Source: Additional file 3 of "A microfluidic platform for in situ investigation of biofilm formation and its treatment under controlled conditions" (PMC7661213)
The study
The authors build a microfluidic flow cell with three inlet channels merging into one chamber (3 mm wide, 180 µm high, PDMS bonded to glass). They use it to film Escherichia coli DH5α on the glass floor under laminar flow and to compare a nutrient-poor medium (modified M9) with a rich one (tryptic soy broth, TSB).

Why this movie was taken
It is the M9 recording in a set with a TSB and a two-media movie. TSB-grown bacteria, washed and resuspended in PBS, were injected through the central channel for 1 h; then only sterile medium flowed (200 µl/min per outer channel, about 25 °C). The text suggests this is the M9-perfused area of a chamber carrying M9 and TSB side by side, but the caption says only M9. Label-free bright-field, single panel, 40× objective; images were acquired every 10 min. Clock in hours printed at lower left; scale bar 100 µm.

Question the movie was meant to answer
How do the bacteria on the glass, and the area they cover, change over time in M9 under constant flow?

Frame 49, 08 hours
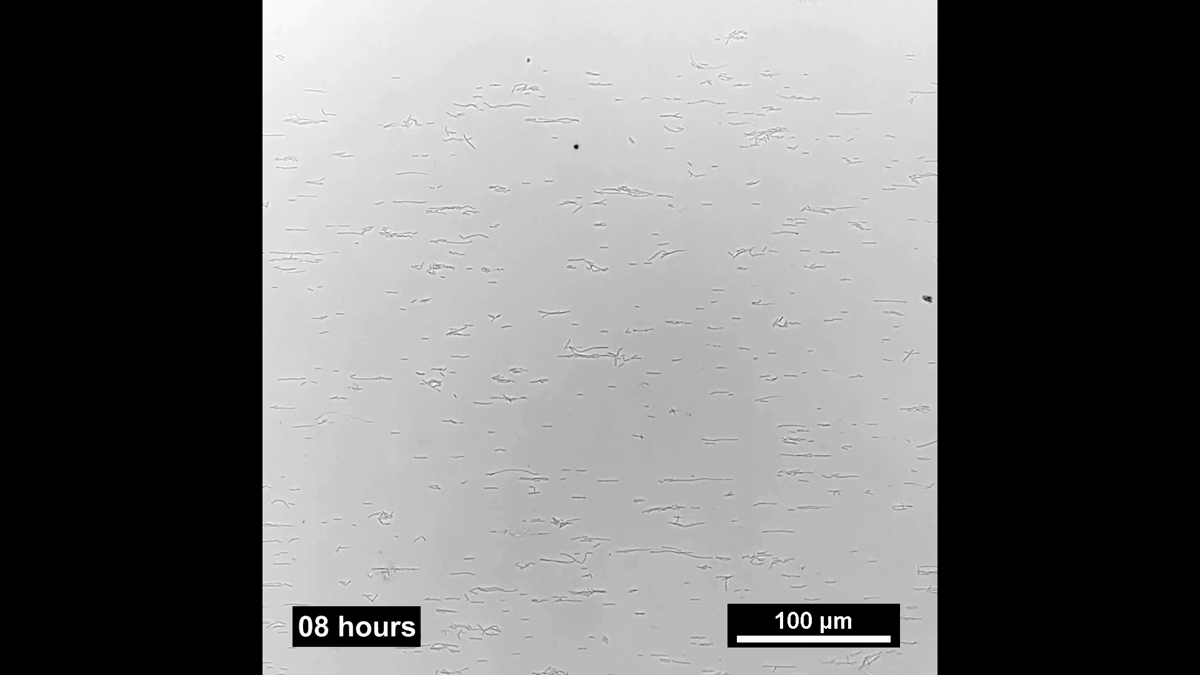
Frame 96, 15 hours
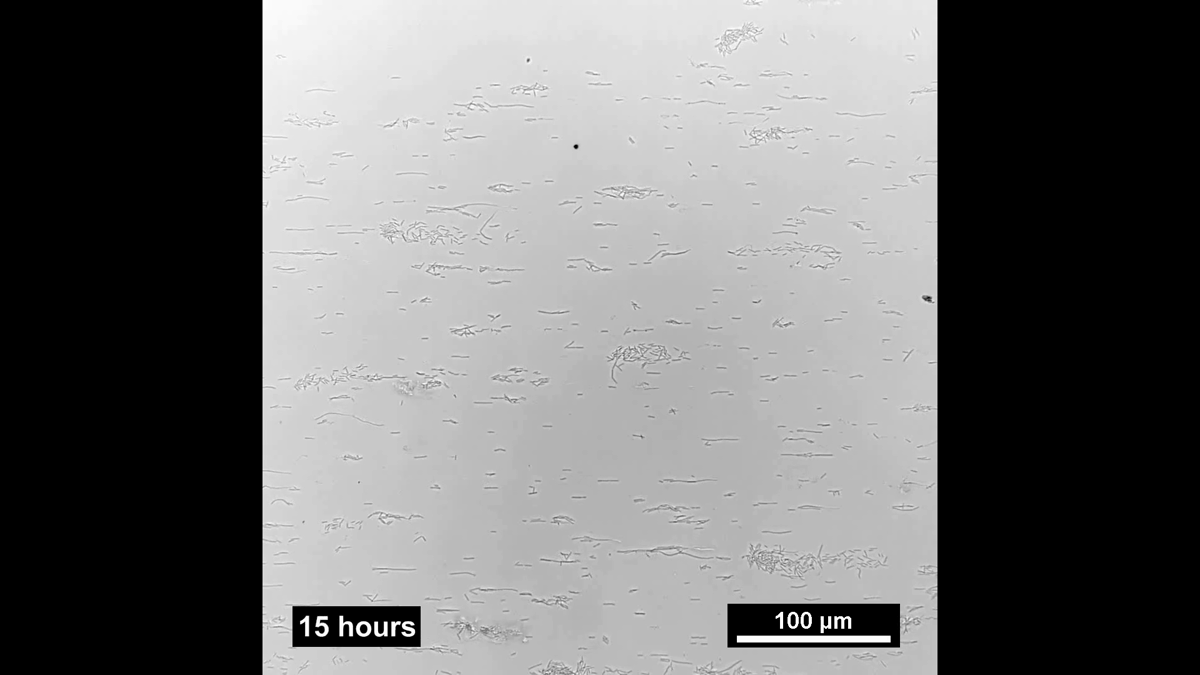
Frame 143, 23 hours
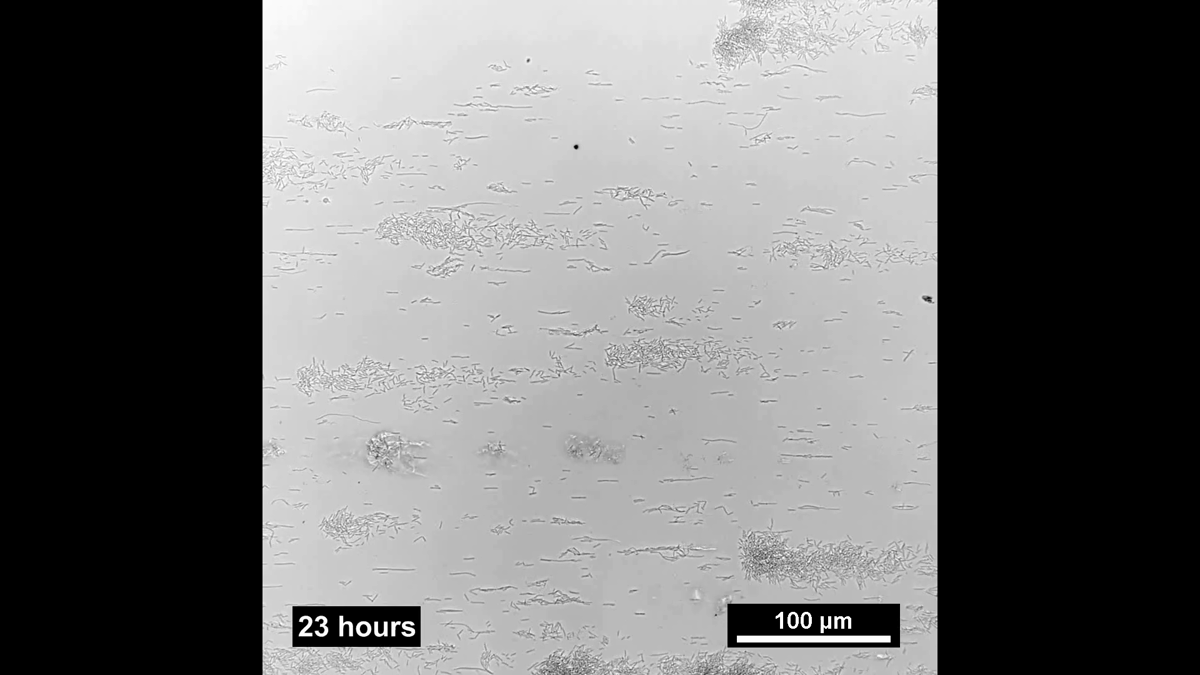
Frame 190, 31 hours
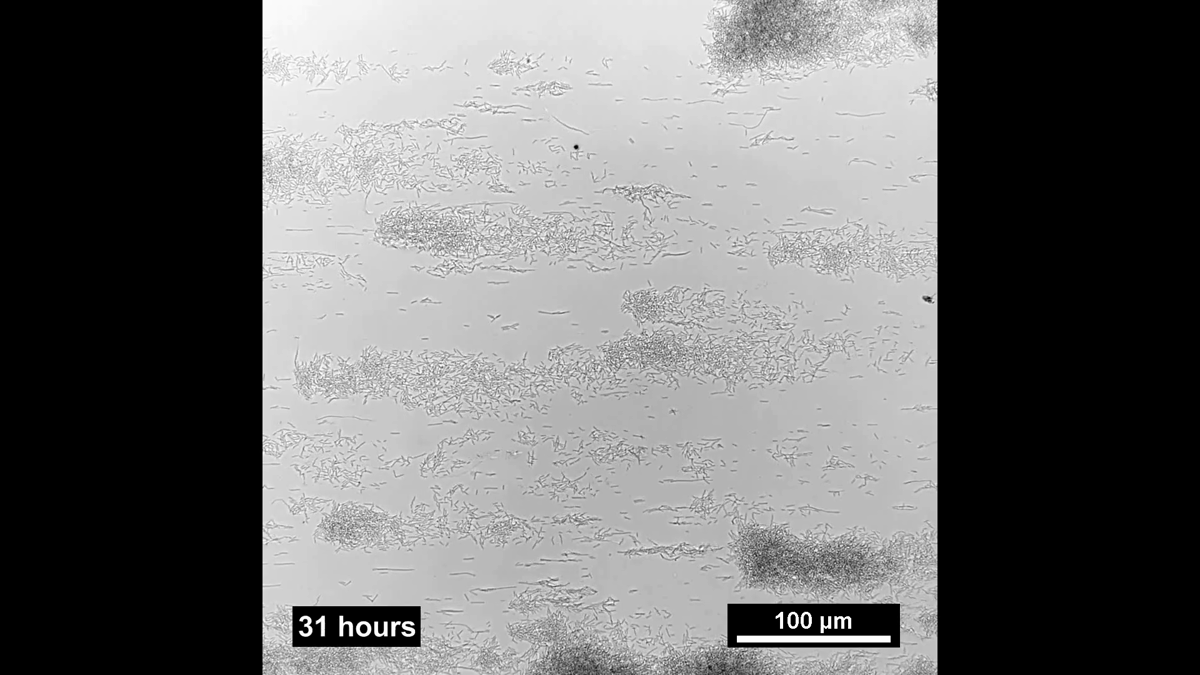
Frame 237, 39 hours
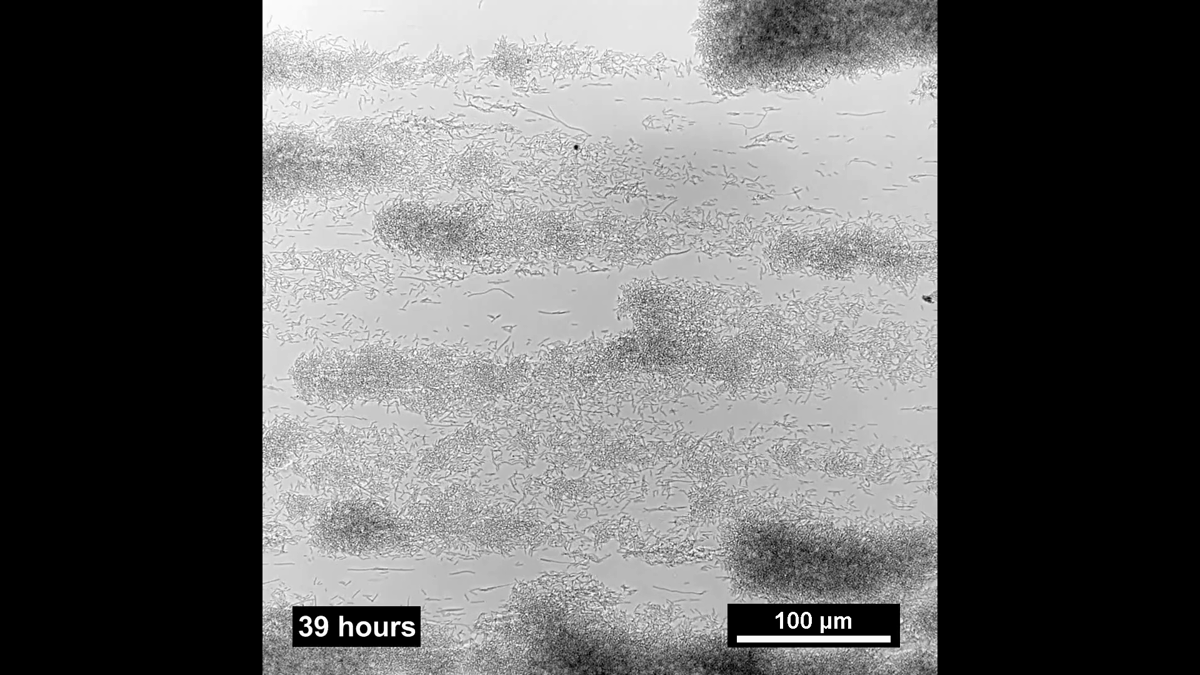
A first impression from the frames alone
A row of tethered clumps occupies one lane and that same lane is then sown with rods. Seen: several out-of-focus clumps line up along the flow axis from about 21 h, are rearranged at 23 h and are gone by 25 h; scattered rods then build up along that lane by 29-31 h and later form a mat. Inference: from the stated flow and chamber size, mean speed is about 12 mm/s, so free aggregates would cross the field in well under a second. Clumps seen in several frames must be anchored or replaced repeatedly. Beads of cells on a suspended strand (a streamer) would explain both the alignment and line-shaped seeding. The novelty would be a temporary streamer laying down a linear colony.

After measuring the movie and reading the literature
Creeping row of bacterial clumps seeds its lane
In one movie, a row of bacterial clumps crept slowly along a strip of glass despite fast flow and was lost in stages, while single cells settled beneath and just downstream and later grew into part of the biofilm there.

What cannot be tested comes first: no strand is resolved, settlers are not traced back to clumps, and there is one event in the only M9 movie.

The first reader's description holds. From about 20 h faint patches hang over one lane; from about 21 h a large clump enters, and for three hours four or five clumps lie along the flow while rods on the glass stay sharp. Drift and repeated frames are excluded.

Three of three clumps tracked over five frame intervals crept 29-35 um in about 48 min. Mean flow is 12 mm/s, so something holds them. Their steps mostly rise and fall together, as on one strand, but a fourth clump moved out of step and one departed on the last step. The row was lost in three pieces, downstream half first. Elsewhere a single clump moved along alone. A strand is about an even bet; tethering or adhesion is near certain.

The lane gained 8.0 settlers per 10^4 px across the event, against 1.1 in each of two earlier windows and 0.7-1.7 in bare bands. Bands beside growing plumes gained as many, so the lane is not unique. Within it, 31 of 34 new rods lie where the clumps were, and 3 downstream, where 17 of 38 residents sit. On glass without haze in the previous frame, arrivals in frames 145-150 were about twenty times those far from plumes, then fell to zero by 161-171. These 25 events include repeats; about 13 rods are distinct.

Several measurements limit the claim. Arrivals were already raised at frames 121-130. Counts over 145-150 are nearly flat, and the first loss left none or one, so break-up itself is not shown to sow. Clumps passing at 14 h left no lasting trace. Left-lane coverage rose from 3% to 35% by frame 220, but the downstream part rose from 5% to 23%. Newcomers expand more than residents, but equally so outside the lane.

No train appeared in 2 of 2 other biofilm movies. The narrow-channel movie shows a creeping aggregate that vanishes, with rods on the floor afterwards. The paper reports streamers only there and shows this lane at 36 h without comment. Streamers that creep and fail, and clusters that shed cells and roll, are known. What remains new is one counted, time-resolved case in a wide chamber.

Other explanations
1. Separate aggregates sticking to and rolling along the glass. For: single clumps and a pair move in other episodes; E out of step. Against: shared steps of A, B, D; simultaneous downstream loss. About 0.4. It would still be clumps sowing a lane.
2. Free aggregates replaced at the same spots. Against: shapes persist and positions advance smoothly. Below 0.03.
3. An upstream colony sheds cells into this lane, and the clumps are only its sign. For: lane arrivals already raised at frames 121-130; plume-fed bands gain as many settlers. Against: fall to 0.16 then 0.00 after the clumps left (crowding makes the detector conservative); few settlers further down the same lane. About 0.25 as main cause.
4. Settlers were hidden under clumps and only uncovered. Applies to an unknown share of the 36. Against for about 13 rods first seen on glass without haze.
5. Drift, focus or splice artefact. Against: checks. Below 0.02.
6. Residents alone fill the lane. Against: 2 of 10 isolated residents in the left lane doubled their area. For: in the whole lane with a longer window, 6 of 22 isolated residents more than doubled. Residents therefore contribute.

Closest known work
Nearest opened: PMC7661213 (the source) for clumps that creep and wash away in the same strain, in a narrow channel with no deposition claim.
PMC6637047 (opened, passages): S. aureus agglomerates shed cells and roll downstream; cites rolling migration of clusters. Same: clumps moving on the floor and shedding. Differs: species; no settler counts in the passages read.
PMC4997318 (opened, passages): Pseudomonas floc streamers creep, then fail under steady flow. Differs: micropillars, minutes, no wall seeding in the passages read.
PMC11263347 (opened, passages): E. coli under shear splits into dividers and adherent non-dividers; reattachment from upstream at ultra-low shear. Bears on residents that expand little; no aggregates in the passages read.
Search summaries only: PMC4538384 (flocs on pillars sheared into streamers), PMC4807362 (biofilms likely often seeded by aggregates), PMC9380405 (streamers versus wall shear stress).
Left as new: one time-resolved case, with settler counts, of a creeping clump row whose lane was seeded while it was overhead.

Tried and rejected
Settler detector at threshold -9 gave 31 events and missed visible rods; -4 used instead. The automatic clump list mixed clumps with colonies; position guide only. Tracks after frame 139 hopped between clumps; dropped. Transient detector flagged the clock and plumes; only its picture was used, and its frames 55-66 episode (y about 565) was not followed up. 'Sown mainly at break-up': dropped, haze-free counts are nearly flat and the first loss left 0-1. 'Every clump sows': rejected, frames 86-91 left coverage at 2.7-2.9%. 'Streamer cells grow better' and 'tilted rods mark streamer cells': rejected, the same outside the lane. 'Lane uniquely seeded': rejected, plume-side bands match it.

